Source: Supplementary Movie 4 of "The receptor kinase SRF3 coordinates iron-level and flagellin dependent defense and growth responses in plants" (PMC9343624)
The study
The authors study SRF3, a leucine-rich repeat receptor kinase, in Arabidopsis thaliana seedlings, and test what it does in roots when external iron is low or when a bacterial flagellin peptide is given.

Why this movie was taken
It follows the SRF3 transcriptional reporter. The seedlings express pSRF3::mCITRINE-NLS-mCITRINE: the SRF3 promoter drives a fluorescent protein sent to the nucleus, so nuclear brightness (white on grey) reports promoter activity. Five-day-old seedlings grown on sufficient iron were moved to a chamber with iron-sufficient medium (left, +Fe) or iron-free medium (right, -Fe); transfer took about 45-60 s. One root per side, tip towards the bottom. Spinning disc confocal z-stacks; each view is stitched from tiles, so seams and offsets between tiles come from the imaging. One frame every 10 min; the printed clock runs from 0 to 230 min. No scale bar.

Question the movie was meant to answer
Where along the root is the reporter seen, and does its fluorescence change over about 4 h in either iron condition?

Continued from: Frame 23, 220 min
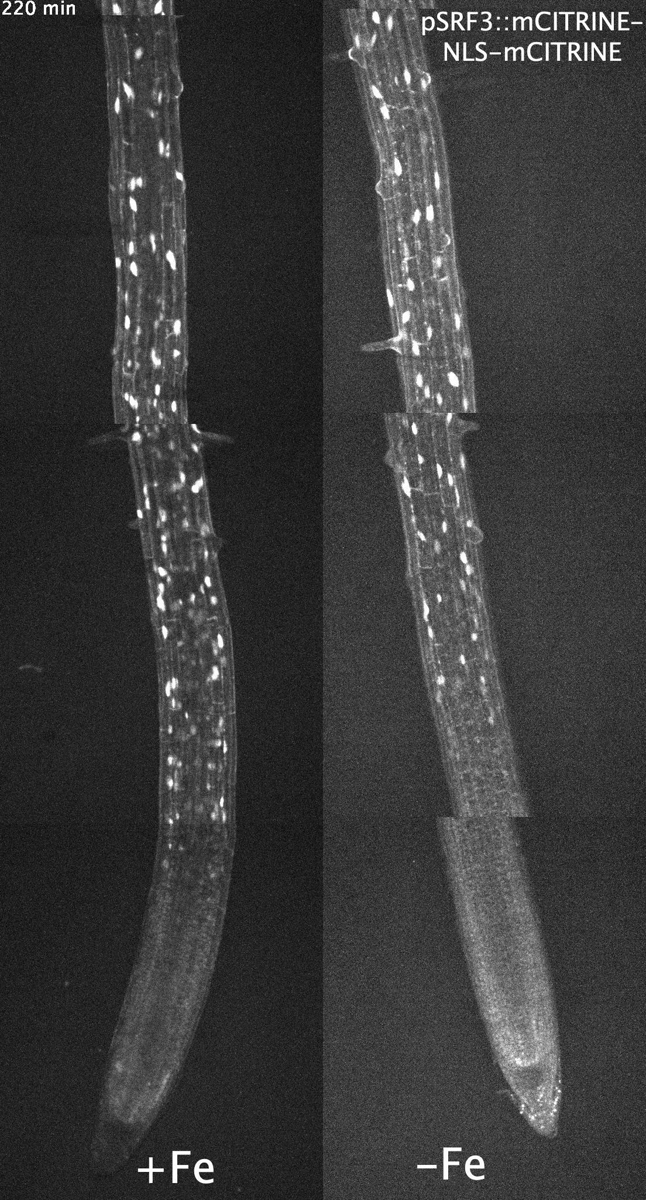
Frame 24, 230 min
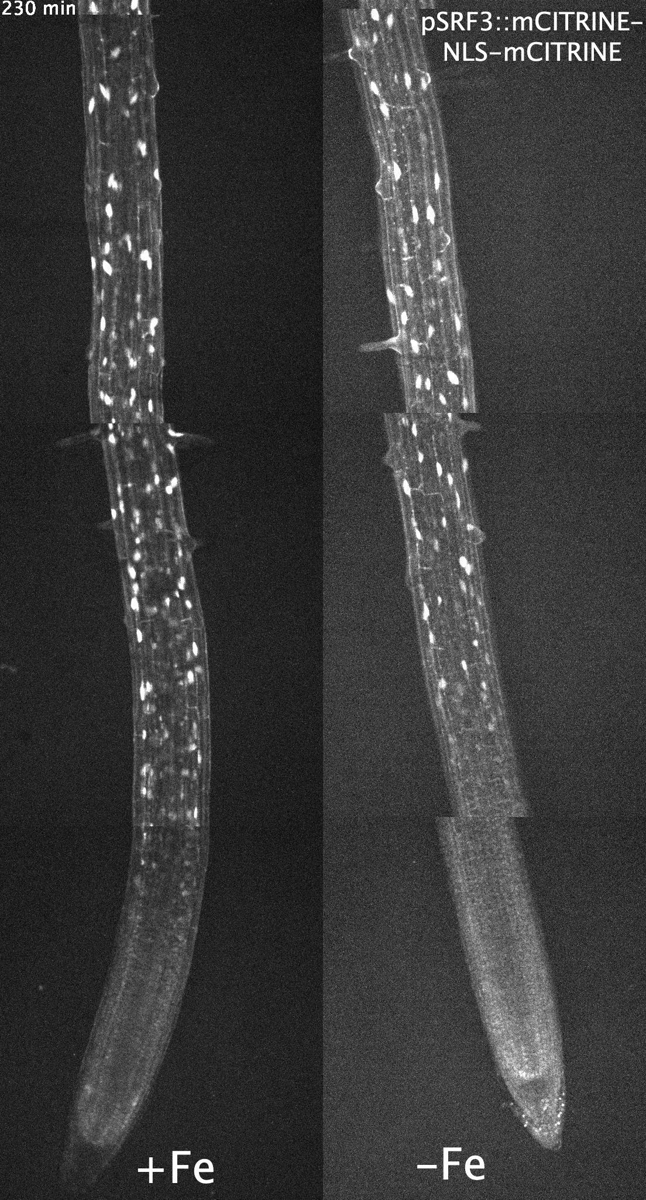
Cells behind both meristems still expand after nearly four hours. The +Fe root's sideways movement is a shift of the view shared by mature nuclei, paired hairs and a stationary speck, none of which move appreciably lengthwise; its tip therefore really advances, somewhat farther than the −Fe tip. The −Fe tip also advances while mature cells stay put.

In the +Fe root, the flank cohort keeps its mCITRINE and faint nuclei persist below it. In the −Fe root, the youngest of the long-established bright nuclei again lag behind the tip, and the few newer ones below them remain visible. Some mature −Fe nuclei near the root hair shift relative to stationary neighbours without clear dimming, supporting movement within cells over promoter shutdown.

Over the whole movie, reporter activity starts as cells leave the meristem and persists into the root-hair region. The +Fe root gains many positive nuclei, while the −Fe pattern is maintained with sparse additions, mostly in the last hour and a half. Individual nuclei fall behind the tip in both roots as cells below them expand, so the contrast lies in recruitment. That may reflect weaker promoter activation without iron, but different starting states, single roots, saturated nuclei and long-lived mCITRINE prevent that conclusion.

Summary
Root cells divide in the meristem, elongate and then differentiate, so position along the root records their age. At 0 min SRF3 promoter activity already follows this sequence: the meristem is weak and diffuse, while older nuclei contain abundant mCITRINE. Both roots elongate over 230 min, with mature cells supplying little of the extension.

In the +Fe root, cells leaving the meristem accumulate reporter, first along the flanks and later across the root. The front of strong signal gains on the tip until about 110 min, then roughly keeps pace, and total nuclear signal rises about threefold. In the −Fe root, bright nuclei initially reach further tipward. The front slips behind the tip steadily until about 180 min, by roughly a quarter of its starting distance; a few new nuclei then brighten below it and the gap stops widening. Total signal rises only slightly. In both roots a given nucleus covers only about half to two thirds of the tip's distance once cells below it expand, so the contrast is how many younger cells join. Weaker promoter activation without iron could explain this.

Differentiation continues in both conditions: bulges become root hairs, including a −Fe hair tubular by 210 min. Corrected for shifts of the view, growth is similar for about 80 min; thereafter the +Fe root elongates about 1.4 to 1.5 times as far. Two companion movies of other lines differ in opposite directions, so single roots cannot tie this to iron.

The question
The movie answers this partly. Location is clear: at 0, 80 and 230 min, nuclear reporter is strong from early elongation into the root-hair region and weak in the meristem. A constitutive nuclear marker in the companion movie shows nuclei throughout the meristem, so their absence here is not a failure of imaging depth. Separate work reports the same promoter gradient (PMC13666039). Cap spots in the −Fe root remain unidentified.

Change over time is less certain. The +Fe root gains many bright nuclei near the meristem (0, 80, 140 and 210 min). The −Fe root gains only a few, mostly after 140 min, while older signal largely persists and some nuclei look dimmer. This is compatible with reduced activation without iron but does not prove it, because of single roots, unequal starts, focus and seams, saturated nuclei and long-lived mCITRINE. Receptor protein is not measured.

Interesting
1. Individual +Fe nuclei fall behind the tip while the reporter front does not, so younger cells are continually recruited. This suggests that SRF3 activation is coupled to the exit from division. I am moderately confident. A division marker, cell-length measurements and a destabilised reporter, imaged in many roots, would test this and show whether the sparser −Fe recruitment is transcriptional or follows slower cell displacement.

2. The +Fe tip bends increasingly from about 150 to 230 min. Unequal flank elongation is plausible, from touch, gravity or uneven contact with medium; passive bending is also possible. My confidence in a growth response is low. Tracking cell lengths on both flanks alongside an auxin reporter, with chamber orientation varied, would separate these.

3. Small bright spots travel with the −Fe root cap from 0 min, too early for an iron response. They could be reporter-positive cap nuclei, autofluorescence or dying cap cells. I am confident they belong to the cap but not of their identity. Spectral imaging of nontransgenic roots, a nuclear counterstain and a viability dye would distinguish them.

